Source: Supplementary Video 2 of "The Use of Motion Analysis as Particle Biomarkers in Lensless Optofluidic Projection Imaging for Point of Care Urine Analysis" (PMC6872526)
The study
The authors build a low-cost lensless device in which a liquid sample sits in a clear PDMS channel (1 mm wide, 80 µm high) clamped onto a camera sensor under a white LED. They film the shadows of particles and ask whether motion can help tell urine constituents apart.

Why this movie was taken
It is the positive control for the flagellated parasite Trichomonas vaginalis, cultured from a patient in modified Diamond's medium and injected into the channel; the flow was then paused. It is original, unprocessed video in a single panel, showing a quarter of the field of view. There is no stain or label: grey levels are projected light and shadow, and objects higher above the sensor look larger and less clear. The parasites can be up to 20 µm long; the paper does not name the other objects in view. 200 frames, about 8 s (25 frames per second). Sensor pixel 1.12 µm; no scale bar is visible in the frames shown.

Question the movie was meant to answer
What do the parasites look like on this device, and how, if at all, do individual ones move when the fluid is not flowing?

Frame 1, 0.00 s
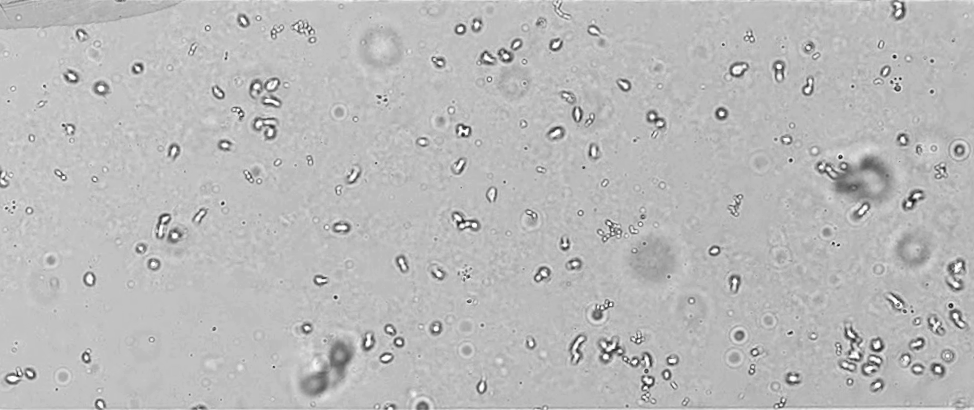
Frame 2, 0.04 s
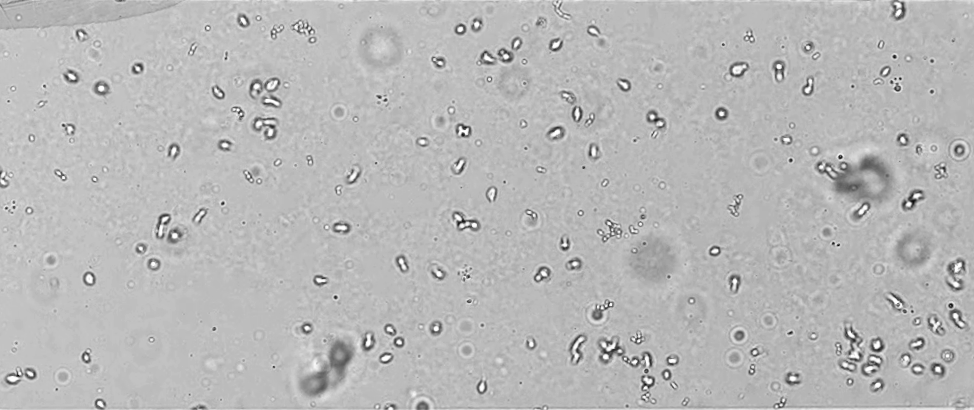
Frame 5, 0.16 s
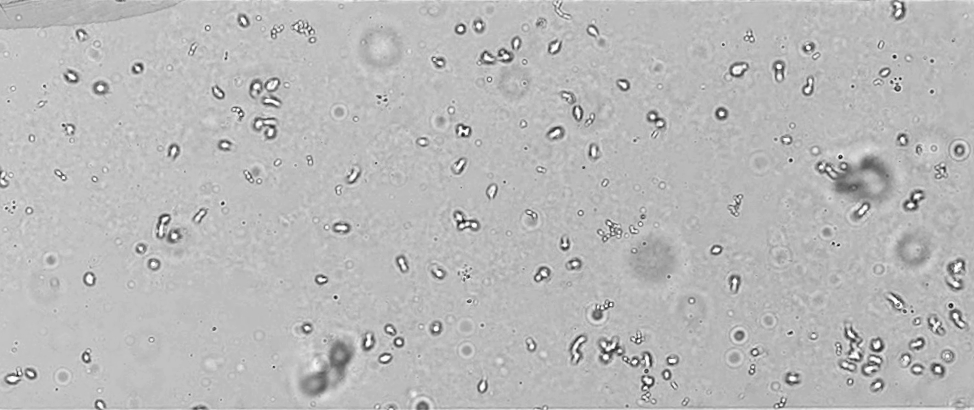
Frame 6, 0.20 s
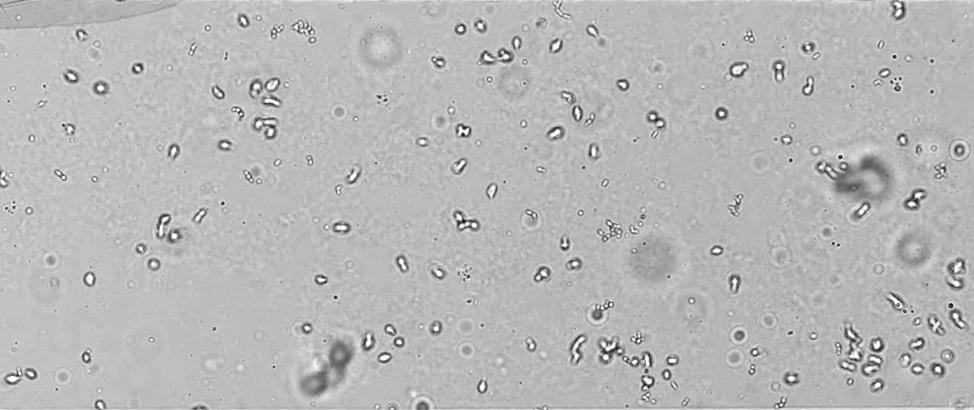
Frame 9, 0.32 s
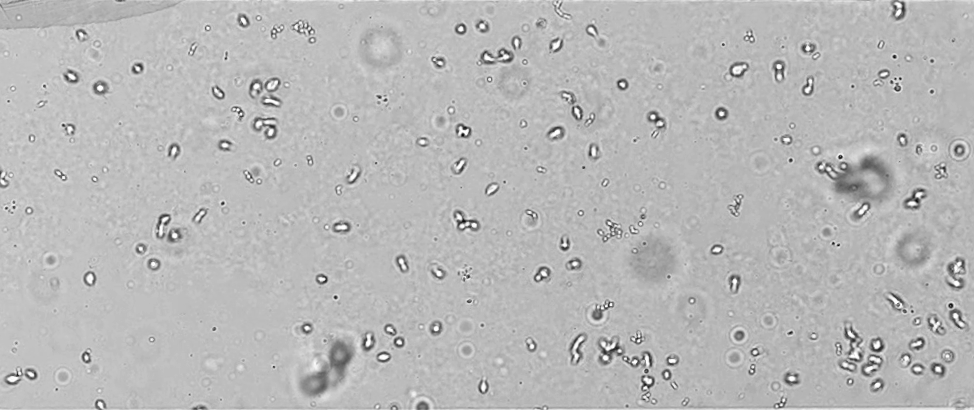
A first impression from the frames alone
One swimmer follows an opening spiral: it always turns the same way while speeding up. Seen: the path runs left, down, right, up, left, down and finally down-right. The heading turns counterclockwise in projection by clearly more than one full turn, with no visible reversal. The first loop is tight and the second much wider. Distances in the successive notes (about 10, 13, 16, 17 and 20 µm per second, then about 13 µm in the last 0.56 s, if the pixel scale holds) imply that speed roughly doubled. Early travel is slower still. The notes recorded travel with, across and against the drift, but not the constant turning sense or the speed-up. Inference: this is chiral swimming, not random reorientation. The loops may widen because the cell moves away from a wall, or because flagellar thrust rises relative to torque. Its last turn also carries it away from the still neighbour, so an encounter effect is possible.

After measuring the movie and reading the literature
One parasite spins steadily while swimming ever faster
One Trichomonas cell (1 of 33 moving objects tracked) goes round in an opening spiral: its body keeps turning the same way at a roughly steady rate while its speed rises from about 4 to about 20 micrometres per second, and the turning slows around the time it passes a still neighbour.

This is a single cell and a single event. Why it speeds up was not tested: height, flagella and local fluid drift could not be measured.

A round, bright-centred parasite in the resting field does what the first reader said. Through all 200 frames it turns counterclockwise on screen through about 540 degrees. Apparent reversals appear only with short smoothing: in frames 1-4, when it hardly moves, and once at frame 159. One-second displacements climb from 3.9 to about 20 µm/s, with a dip near frame 135; an immobile neighbour stays below 1 µm/s. If 4 µm/s of drift is assumed, turning sense and overall rise survive, but the first two quarters become equally fast.

The new measurement is body rotation. Marks in the dark ring, registered from frame to frame, turn at 67-72 degrees per second in frames 41-140 and 38-39 afterwards, against path turning of 75 and 34. Six immobile cells score about zero. Before frame 40 the match fails: spin is 51-77, depending on lag, and the path turns at 102. From then on the path bends because the whole cell rotates, and the spiral opens because speed rises at near-constant spin.

The pattern does not generalise. Of 33 validated moving tracks, 4 speed up in every quarter, 5 turn one way, and 1, this cell, also has spin locked to path. Cells 17 and 79 do the opposite, turning faster as they slow.

Chiral swimming is therefore well supported for this cell. The cause of the speed-up is open. Shadow size shows no trend, giving no support to leaving a wall, but it was not calibrated. Tipping over of an end-on cell would raise projected speed, yet the signs are subpixel and elongation falls at the highest speeds. Rising thrust or a loosening attachment fits equally well. The fall in turning near frame 140 coincides roughly with passing a still neighbour, but precedes the closest approach at frame 155.

The source paper already prints the shape: Fig. 2, panel 6, shows this cell's spiral without time information, and the text speaks of corkscrew, zig-zag and slow spinning motion. Fixed-sense circling and spinning on the spot are known in sperm (PMC4354980). What remains new is the timing, the turning sense and the match between spin and path in one trichomonad. No other movie shows resting parasites.

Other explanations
1. Random reorientation: 0.05. Against: about 540° one way and matching body spin. For: the movie is short and 28 of 33 other or same-field tracks are not one-way, so one run this long in one cell is a selected case.
2. Drift artefact: 0.03 for the spiral as a whole; near neighbours still, result survives assumed 4 µm/s. Drift could still reshape the first half of the speed curve.
3. Cell leaves a wall (first reader): 0.15. Shadow size shows no trend but the proxy is uncalibrated, so untested rather than excluded.
4. Thrust rising relative to torque, or a tether that loosens: 0.45. Fits spin already present at 4-6 µm/s. Sperm tethered to glass spin and sometimes detach (PMC4354980). No tether is seen here.
5. Encounter effect on the last turn only: 0.4. Two-segment fit puts the fall in turning (76 to 32°/s) at frame 140; closest approach, 21 µm between centres, is frame 155, so turning falls before the closest point. Cannot explain the first 5.5 s, with the neighbour 32-47 µm away. One event, no control pass.

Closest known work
NEAREST, opened: PMC6872526 (source) draws this cell's spiral and names corkscrew and slow spinning. Left as new: turning sense, the speed-up in time, and body spin matching path turning.
Opened in passages: PMC4354980 (mouse sperm): non-rolling sperm circle in one sense set by orientation; tethered sperm spin about the attachment and a few detach to swim. Same kind: fixed-sense circling and spinning on the spot. Different: another cell type; no widening spiral in the passages read.
Opened in passages: PMC8630684 (trichomonad flagella; multiple beating motions like run-and-tumble; no such path); PMC6290798 (T. vaginalis detected by lensless motility; corkscrew with body rotation described for trypanosomes); PMC9586295 (Heterosigma: speed and turning change near walls; sharp turns, not a spiral).
Abstract only: PMC4438609 (E. coli circles near surfaces, curvature set by surface).
No search returned this pattern in a trichomonad, but paywalled literature was not reachable.

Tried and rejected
Corrected from my first version: 'only this cell speeds up steadily' is wrong; 4 of 33 do. Spin equal to path turning does not hold before frame 40. Generalisation failed: in cell 64 and cell 28 spin and path turning differ in some quarters, and cell 102 only roughly agrees. Some tracks do the opposite: cells 17 and 79 turn one way while slowing and turning faster; cell 86 too, but it touches the image edge.
Inconclusive: local drift by cross-correlation and template matching, dominated by static background; rear-notch angle from averaged profiles; tilt proxies. Height was not measurable. Small nearby round cells are not all still: the one at (141,248) reads 0-11°/s and the one at (174,235) -16 to 39°/s with no lock to path.

